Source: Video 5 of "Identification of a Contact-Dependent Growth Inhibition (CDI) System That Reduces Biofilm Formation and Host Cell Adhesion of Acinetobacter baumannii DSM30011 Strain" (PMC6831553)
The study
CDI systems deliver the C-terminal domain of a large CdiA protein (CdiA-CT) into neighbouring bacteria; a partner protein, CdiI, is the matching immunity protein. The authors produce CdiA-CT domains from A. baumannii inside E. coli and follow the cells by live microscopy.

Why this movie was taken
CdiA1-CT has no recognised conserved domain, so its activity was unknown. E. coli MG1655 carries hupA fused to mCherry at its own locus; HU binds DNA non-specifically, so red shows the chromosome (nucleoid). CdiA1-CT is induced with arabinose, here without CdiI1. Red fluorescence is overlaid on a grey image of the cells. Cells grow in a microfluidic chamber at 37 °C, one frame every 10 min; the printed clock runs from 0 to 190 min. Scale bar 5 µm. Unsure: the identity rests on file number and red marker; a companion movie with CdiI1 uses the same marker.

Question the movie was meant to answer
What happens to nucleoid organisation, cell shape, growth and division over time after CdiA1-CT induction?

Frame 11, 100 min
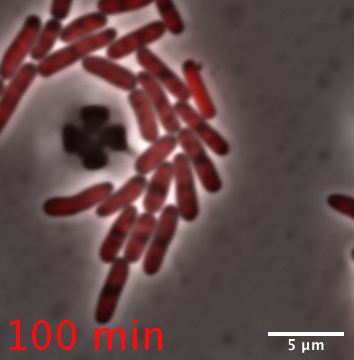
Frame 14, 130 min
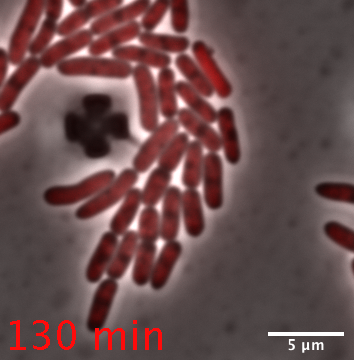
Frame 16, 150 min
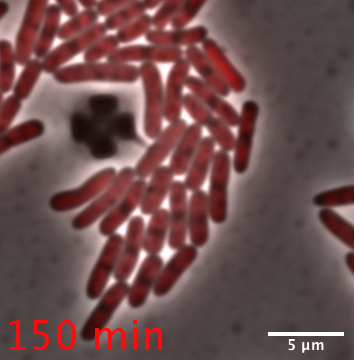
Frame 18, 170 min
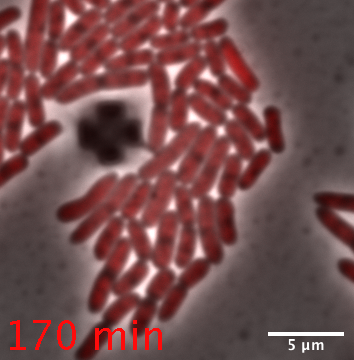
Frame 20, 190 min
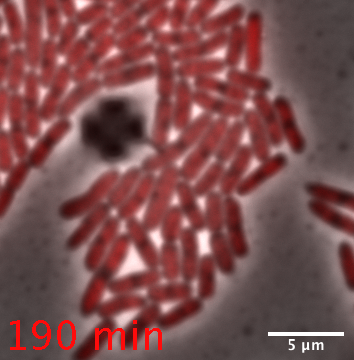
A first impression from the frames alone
One four-cell family slows growth, keeps nearly even HU, then resumes segregation and division. Seen: after about 90 min these four lengthen by about 23% in 30 min, while two tip families gain about 55-60% and divide. Their HU stays nearly even, then HU-poor midcell bands return from about 150 min. By 190 min three have divided or appear divided. Known: repairable breaks in E. coli delay segregation and division with little effect on elongation rate. Inference: a reversible state affecting both biosynthesis and nucleoid layout, such as a toxin pulse that is later diluted or repaired, fits better than a pure division checkpoint. A local effect of crowding or the pillar fits equally well.

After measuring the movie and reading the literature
One bacterial family slows together under a toxin
In a film of E. coli making a bacterial toxin, four related cells slow their growth together after about 90 minutes and show almost no gap in their DNA signal while other cells keep splitting it, but the film cannot show that the toxin, rather than their position, is the cause.

No movie here has a tagged toxin or an uninduced control, so the cause is untested. What is seen is this. Around 90 min, four of four granddaughters of one cell slow together. Before that their summed length doubled in about 40 min. In frames 11-15 they double in 78-115 min; seven of seven other measured lineages take 44-74 min. The closest pair, 78 and 74, nearly meet. Two cells that never grow read near zero, so the method can see arrest, and the family does not widen to compensate.

Red minus green isolates HU. In profiles at least 58 px long, 14 of 15 from the family have almost no central gap (0.18 or less), while 17 of 17 from other lineages have one (0.25-0.58). The gap returns in two of four family cells, which then constrict. Growth recovers in none of four: 99-159 min in frames 15-18. So segregation and division resume in part, but "reversible" is not supported.

Is it crowding at the pillar? Position and descent coincide in this movie. In frames 14-17 the neighbour of A4 doubles in 53 min against 154, and the neighbour of A2 in 55 (drawn 78) against 119. The neighbour of A3 is not clearly faster, and other lineages slow later. In the other CdiA1-CT movie, growth also sorts by founder: four of four tracks slow, three of three fast, and two of two usable tracks of a third founder slow. A fast cell there is nearest the pillar.

The immunity controls disagree. In Video_7, four of four border tracks are fast, 26-48 min. In Video_8, tracks take 55-90 min, one as slow as the family. The media are not stated per movie, so neither control is clean. Late division at a larger size is also weak evidence: an immune cell reaches 89 px undivided.

The paper already reports larger cells and plots uneven division, about 56% with none, and bulk growth that levels off after 2-4 h. Uneven arabinose uptake at this promoter and dependence of nucleoid segregation on polysomes are known. Staggered onset of toxicity shared by relatives is my best inference, at about one half; crowding is a quarter. What remains new is modest: slowing grouped by descent, in one family here and by founder in one other movie, with flat HU measured in the first only.

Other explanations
1. Pillar or crowding (0.25). For: all four cells line the pillar gap, so position and descent are confounded; the neighbour of A3 and other inner cells are slow in frames 14-18. Against: neighbours of A4 and A2 are faster; in Video_6 a fast cell lies nearest the pillar; Video_7 border cells are fast, but the media are not stated per movie and RDM and M9-casa were both used.
2. Toxin-independent variation between founders, medium or imaging stress (0.15). For: Video_8 tracks at 55-90 min with immunity; two non-growing cells exist from time 0. Against: the family grew normally until 90 min.
3. Reversible pulse with recovery (0.07). For: HU dips return in 2 of 4. Against: growth recovers in 0 of 4.
4. DNA breaks or pure division checkpoint (under 0.05). Against: elongation itself falls. RecA-GFP spots are visible in Video_6 but also in Video_8 with immunity, so they do not discriminate; the paper states no spots.
5. Display, blur or halo artefact (under 0.05). Against: same-frame neighbours differ; non-growing cells read near zero.

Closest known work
Nearest: the source, PMC6831553 (opened): same movie; larger cells and uneven division arrest already plotted. Left as new: slowing grouped by descent, measured elongation, and flat HU in slow cells at lengths where others have a gap.
PMC3711423 (opened): cell-to-cell variation in arabinose activation of pBAD; same promoter, no toxin, no families.
PMC8705531 (opened): HipA, growth resumes with inducer present and memory lasts over divisions; here growth does not resume.
PMC12187137 (opened): HupA-mCherry, segregation tied to polysomes and growth; a drug, not a CDI toxin.
PMC5888573 (abstract only): growth heterogeneity of single cells producing MazF.
PMC6336857, PMC7396552 (abstracts only): Acinetobacter CDI.

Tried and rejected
Watershed segmentation merged touching cells and was dropped; lengths come from hand midlines with automatically refined ends, and the two can disagree (I1a: 131 against 74). Two width values failed (A2 frame 15, T2 frame 11). Growth recovery: looked for, 0 of 4. Wider cells: not found. Division at a larger size as a toxin sign: weakened, because a Video_7 cell with CdiI1 reaches 89 px undivided. A clean absence of slow cells with immunity: rejected by Video_8. Touching neighbours always faster: rejected for A3. Searches for lineage-correlated toxin arrest gave no direct match, which does not prove absence.

